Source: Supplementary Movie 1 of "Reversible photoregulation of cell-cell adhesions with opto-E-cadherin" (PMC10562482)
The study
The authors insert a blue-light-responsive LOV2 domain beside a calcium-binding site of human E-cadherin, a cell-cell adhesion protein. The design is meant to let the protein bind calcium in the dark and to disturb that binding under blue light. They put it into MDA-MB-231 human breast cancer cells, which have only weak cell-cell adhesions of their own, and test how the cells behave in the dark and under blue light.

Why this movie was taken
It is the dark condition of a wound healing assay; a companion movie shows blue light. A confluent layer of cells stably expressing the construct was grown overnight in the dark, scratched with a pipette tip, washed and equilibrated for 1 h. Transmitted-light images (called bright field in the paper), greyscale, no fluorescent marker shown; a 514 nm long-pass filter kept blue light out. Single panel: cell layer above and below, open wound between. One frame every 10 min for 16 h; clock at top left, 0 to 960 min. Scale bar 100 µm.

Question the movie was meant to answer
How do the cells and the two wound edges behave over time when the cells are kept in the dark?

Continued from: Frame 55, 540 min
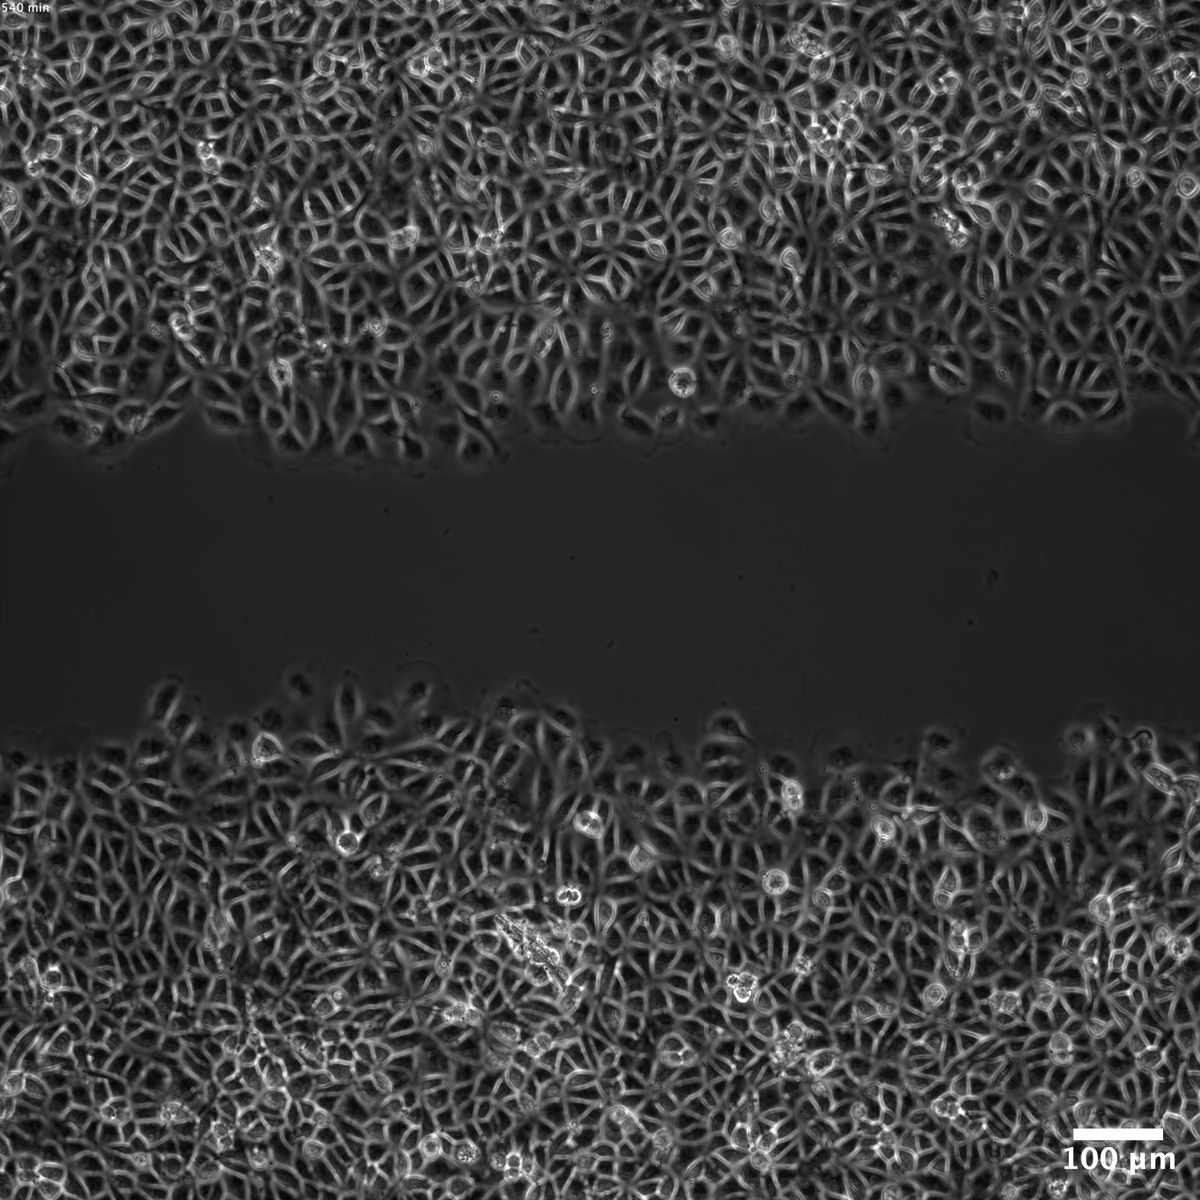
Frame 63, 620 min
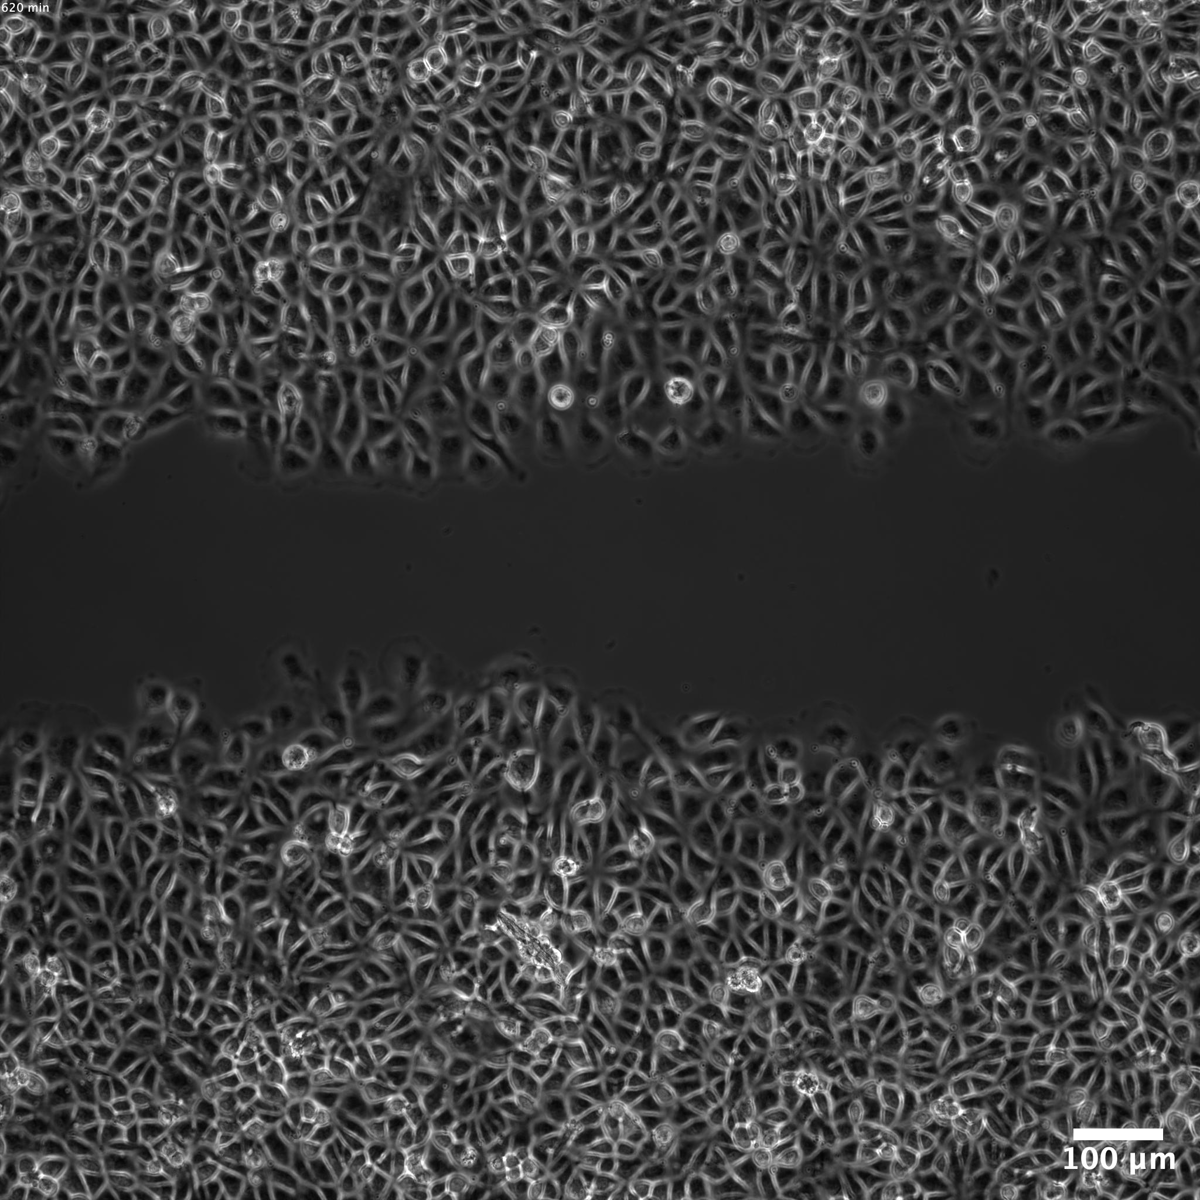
Both fronts keep closing as connected sheets at about the same pace, narrowing the gap by roughly 35–40 µm averaged along the wound and nearer 50 µm at mid-field, and no cell has clearly broken away. The lower bulge still leads, with a broad lamellipodium at its apex. Right of it, the same dome-shaped leader rises once more into the gap, then tilts along the margin and stalls while neighbours draw level. Junctional restraint could hold such leaders to the common front, but so could a simple loss of polarity.

Followers within about 100 µm of the lower margin shift 15–18 µm, outpacing the textured patch, which creeps forward only about 4 µm. Movement still fades with depth but now reaches further back: elsewhere in the lower layer, cells 200 µm behind the margin shift about 12 µm, as expected if pulling or decompression spreads inward.

The two-lobed follower dims into a flatter pair about three hours after its lobes appeared, so it probably did divide, with daughters slow to respread. The cell that had just rounded splits at about 560 min and dims into a pair within the hour, again probably a division. The smaller, deeper bright cell instead becomes granular, strengthening the case for death. Migration and spreading remain the likely main drivers of closure.

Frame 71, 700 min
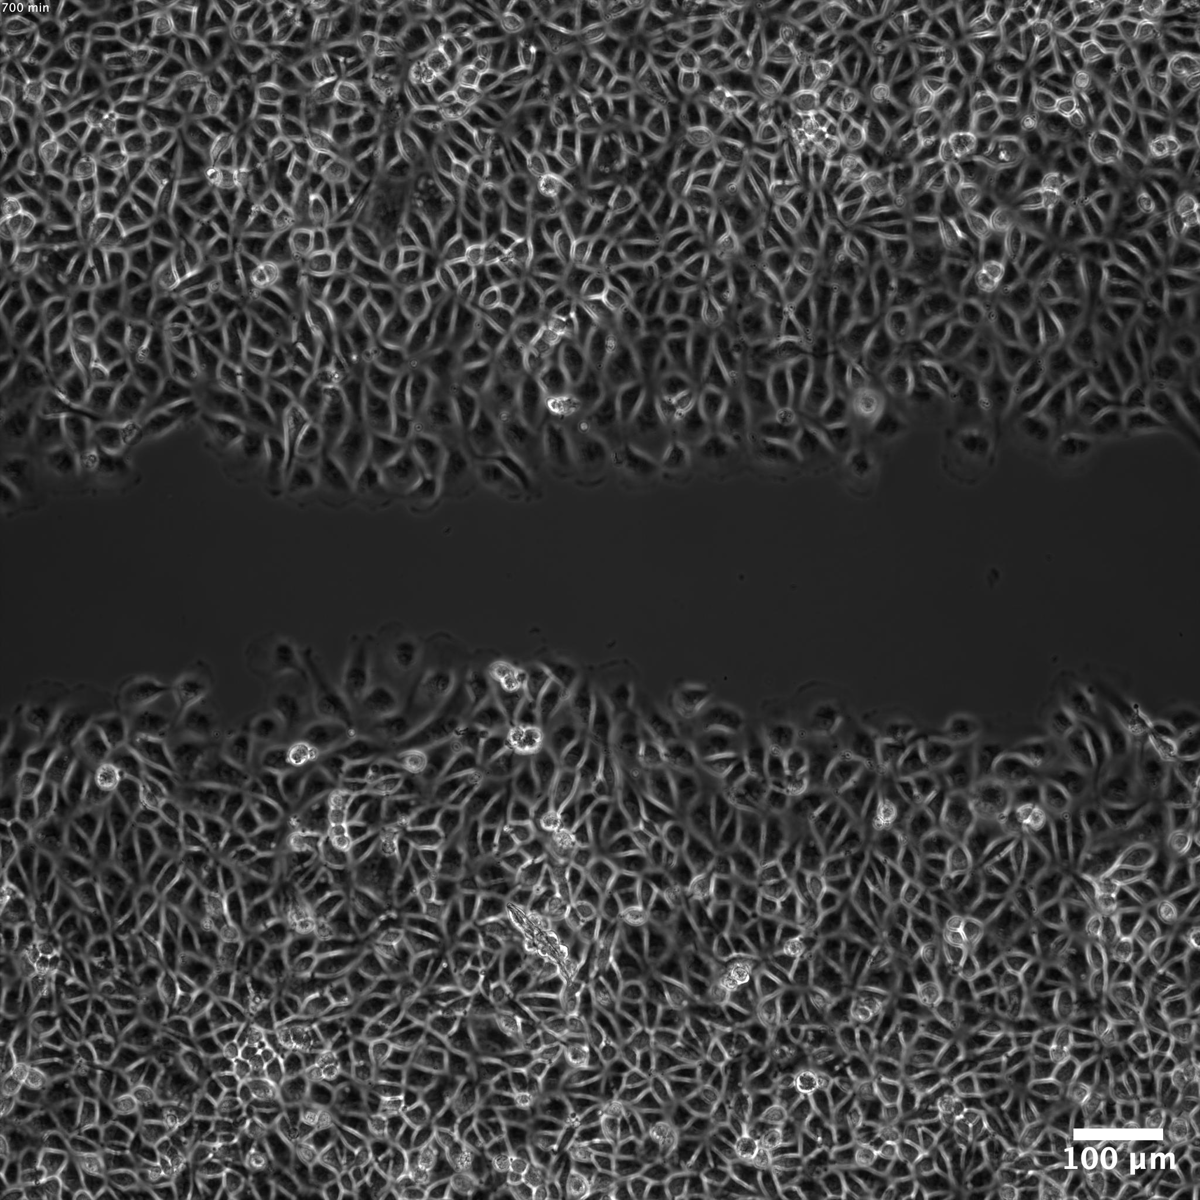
Both fronts keep closing as connected sheets at about the same pace, narrowing the gap by roughly 40 µm averaged along the wound and about 55 µm at mid-field beside the bulge, with no clear escape of single cells. Cohesion is now tested by division at the front. The leader at the bulge apex loses its lamellipodium, rounds within about 20 min and then becomes two-lobed, probably completing mitosis. It drops back slightly but stays beside its neighbours, which carry the front past it. In MDCK epithelium, the cadherin–catenin complex keeps dividing cells bound to their neighbours (PMC11744050); the engineered protein may help in the same way here, although crowding neighbours could also keep the cell in place.

A follower about 70 µm behind stays round for nearly an hour before splitting. Just behind the upper margin, one round cell becomes two-lobed and dims, and another elongates late. Proliferation near the edges therefore adds cells, but the steady closure still points mainly to migration and spreading. The textured patch creeps forward roughly 7 µm, so movement now reaches it more clearly.

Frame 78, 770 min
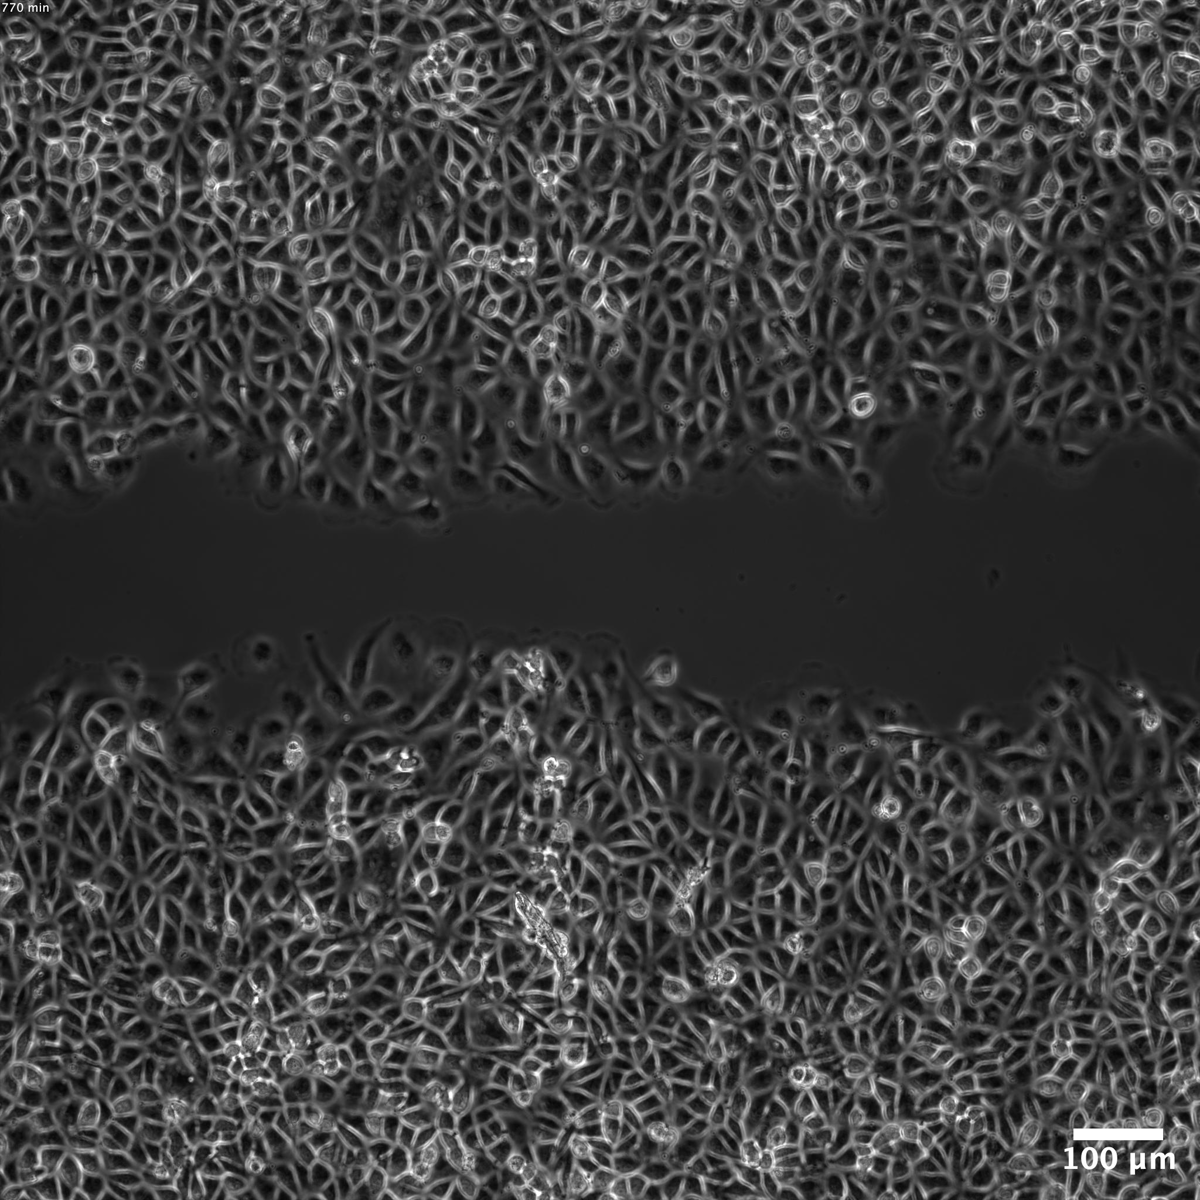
Both fronts keep closing as largely connected sheets while several front-zone cells finish or begin division and some leaders' contacts look strained. The gap narrows by roughly 25–30 µm averaged along the wound, perhaps slightly slower than before, but by more than 40 µm at mid-field, where the bulge leads. The bulge's left-flank leader now has open space around its cell body; its thin lamella may still touch neighbours, but unlabelled images cannot show whether a cadherin junction remains. To the right of the apex, the leader that had protruded and stalled surges again: it lengthens and shifts forward and toward the bulge, keeps a thin tail to the bulge's flank, then rounds up beside the margin, perhaps entering mitosis.

The bright pair near the apex dims and flattens about an hour after splitting, so that division probably succeeded. The cell beside it rounds at about 740 min and becomes irregular and granular by 760–770 min, which could be vigorous blebbing during cytokinesis or death. Behind them, the follower that split earlier also dims into a flatter pair, and another rounds and becomes lobed. A follower further left breaks into small granules that shrink, more suggestive of apoptosis. Neighbours keep the sheet continuous around them all, as cadherin contacts would help them do, but crowding could also close such spaces. The textured patch again creeps forward by about 10 µm.

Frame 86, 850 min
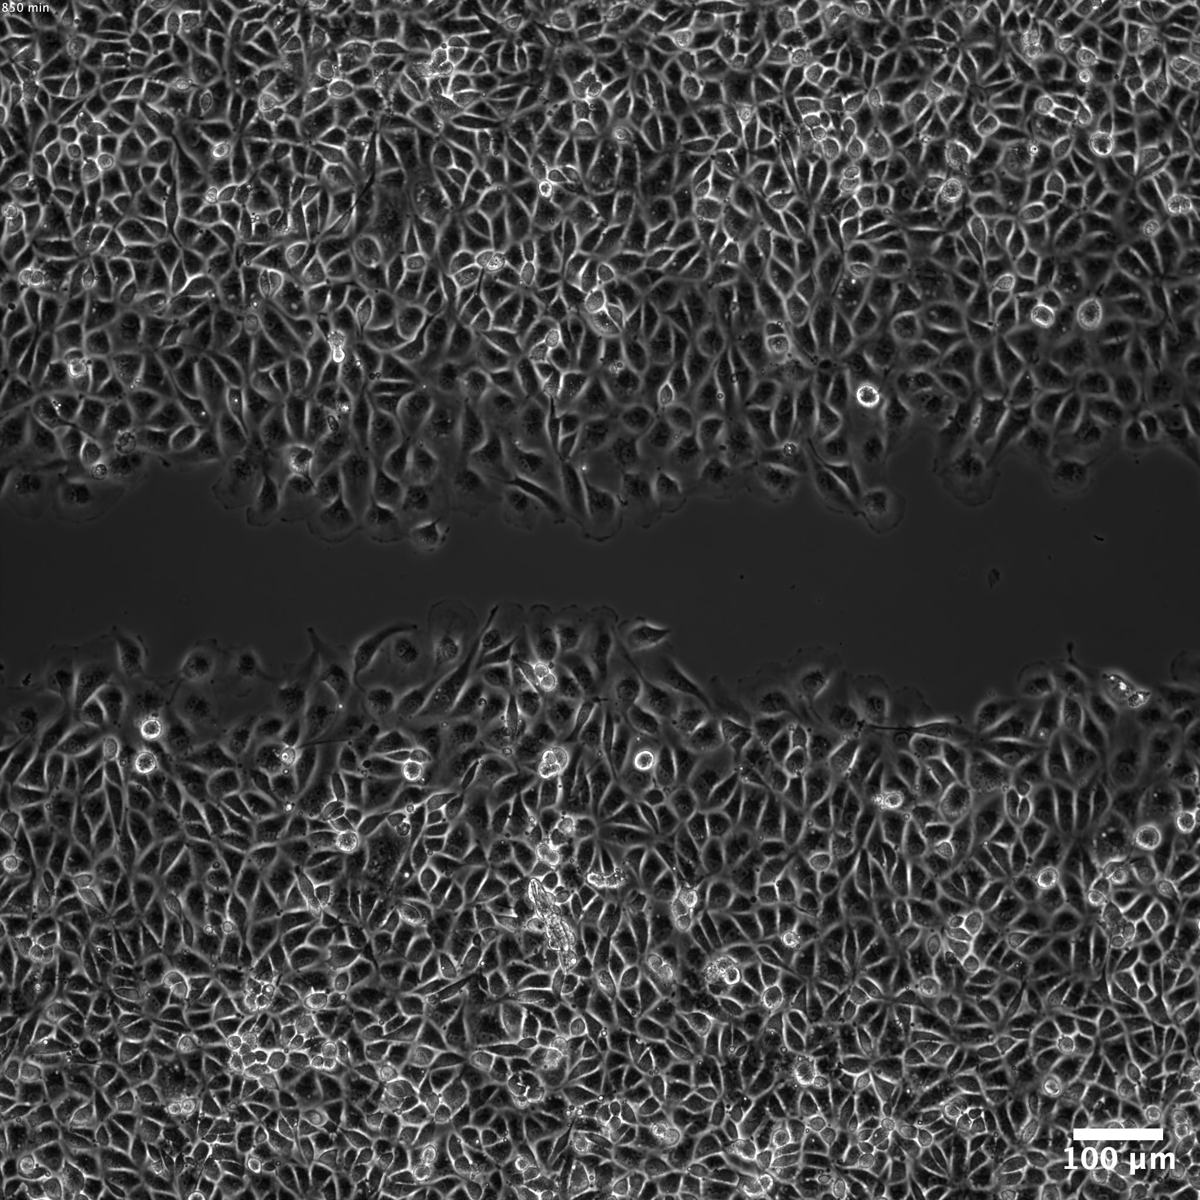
Both sheets keep closing the wound, with the narrowest stretch, at the bulge, now only about 50 µm wide. The upper and lower fronts gain similar ground, roughly 20–30 µm each, though unevenly along their length. Cell bodies in the first rows of both layers move only about 13 µm, so spreading of leaders' lamellae probably adds the rest. Sharper focus now reveals those lamellae better, so part of the apparent narrowing, and of the cells' flatter look, is optical.

The strained leader on the bulge's left flank does not escape. It falls back slightly and shifts toward its outer neighbour, with thin lamellae apparently bridging them, consistent with retained cadherin contacts. The rounded leader right of the apex elongates along the margin without dividing, so the mitosis guess was probably wrong; it lies over its neighbours' lamellae, and its rear still seems to touch the bulge.

New followers round up, and one becomes elongated after about 20 min, probably dividing. The cell beside the apex that had turned irregular settles into two refractile lobes carried with the sheet, which favours division over death. The textured patch advances roughly 12 µm, so deeper followers still move, whether pulled through junctions or relieved of crowding.

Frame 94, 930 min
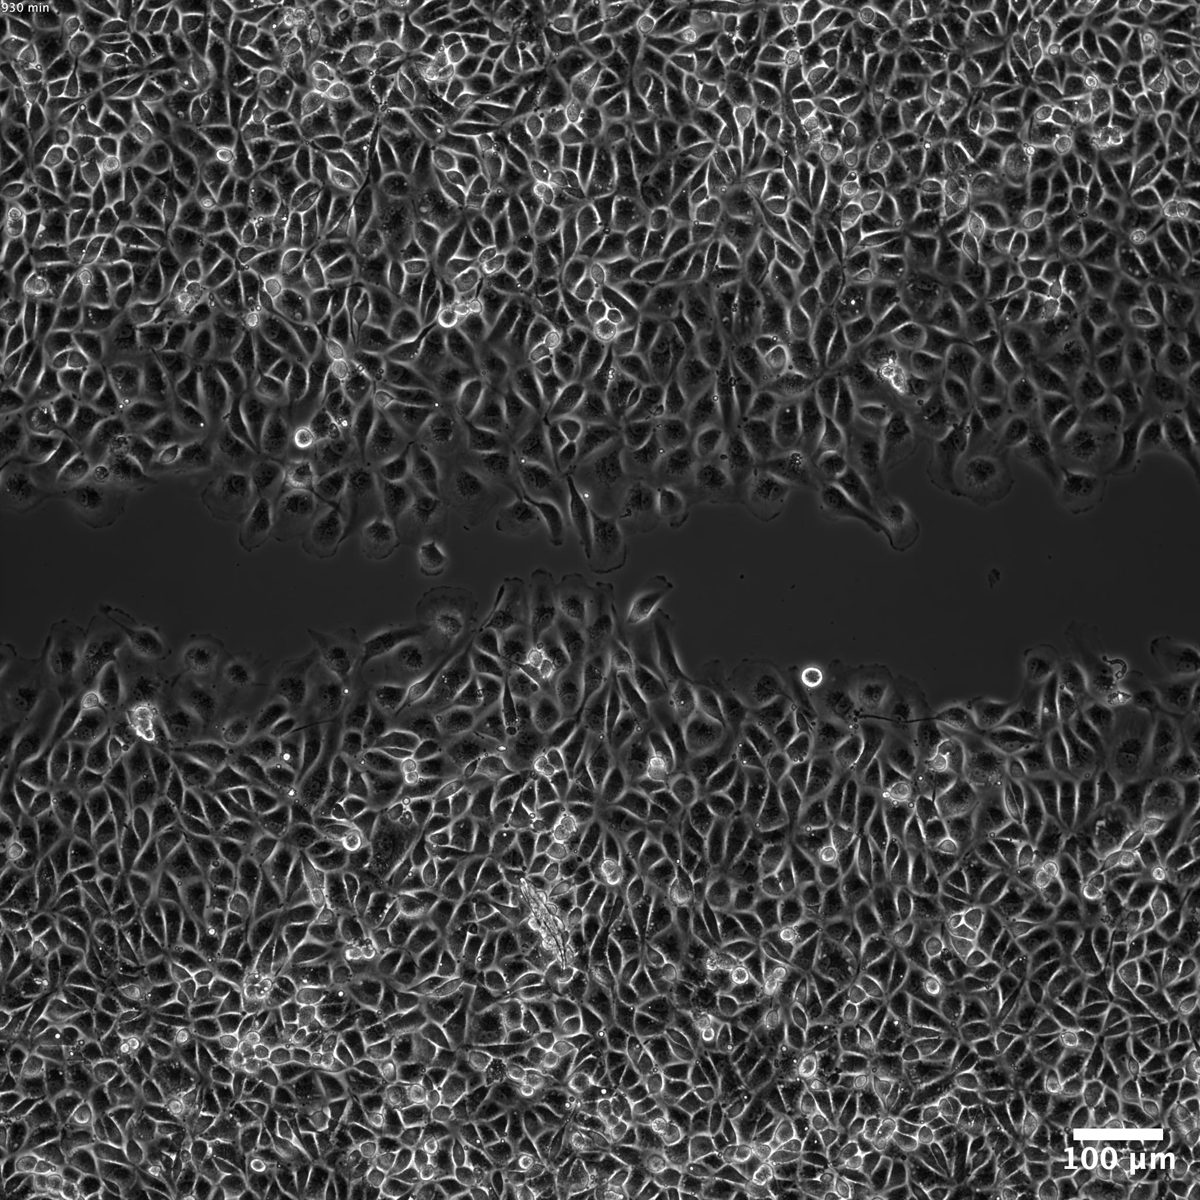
The two sheets are about to meet at the lower bulge, while the upper leader most exposed in the gap loses a side contact without clearly breaking free. Opposing lamellipodia each advance roughly 30 µm at the bulge, leaving about 10–15 µm of substrate and no clear contact. Elsewhere closure is slower and uneven.

The upper leader moves some 25 µm into the gap and stays rounded. Its thin process to the neighbour on one side disappears, leaving bare substrate on both flanks, but the cell behind it spreads a broad, faint lamella right up to its rear. It is therefore still backed by a follower; whether a cadherin junction survives there cannot be seen. Such strain at a few leaders is expected if cadherin levels or contact area vary between cells. The leader right of the apex advances about 35 µm while its rear still seems to reach neighbours at the bulge.

A flat leader on the lower margin rounds within about 20 min but stays in place, probably entering mitosis. Two followers, one in each layer, round for about an hour, burst into blebs and then settle as two lobes, more like division with vigorous blebbing than death. The textured patch advances only about 5 µm.

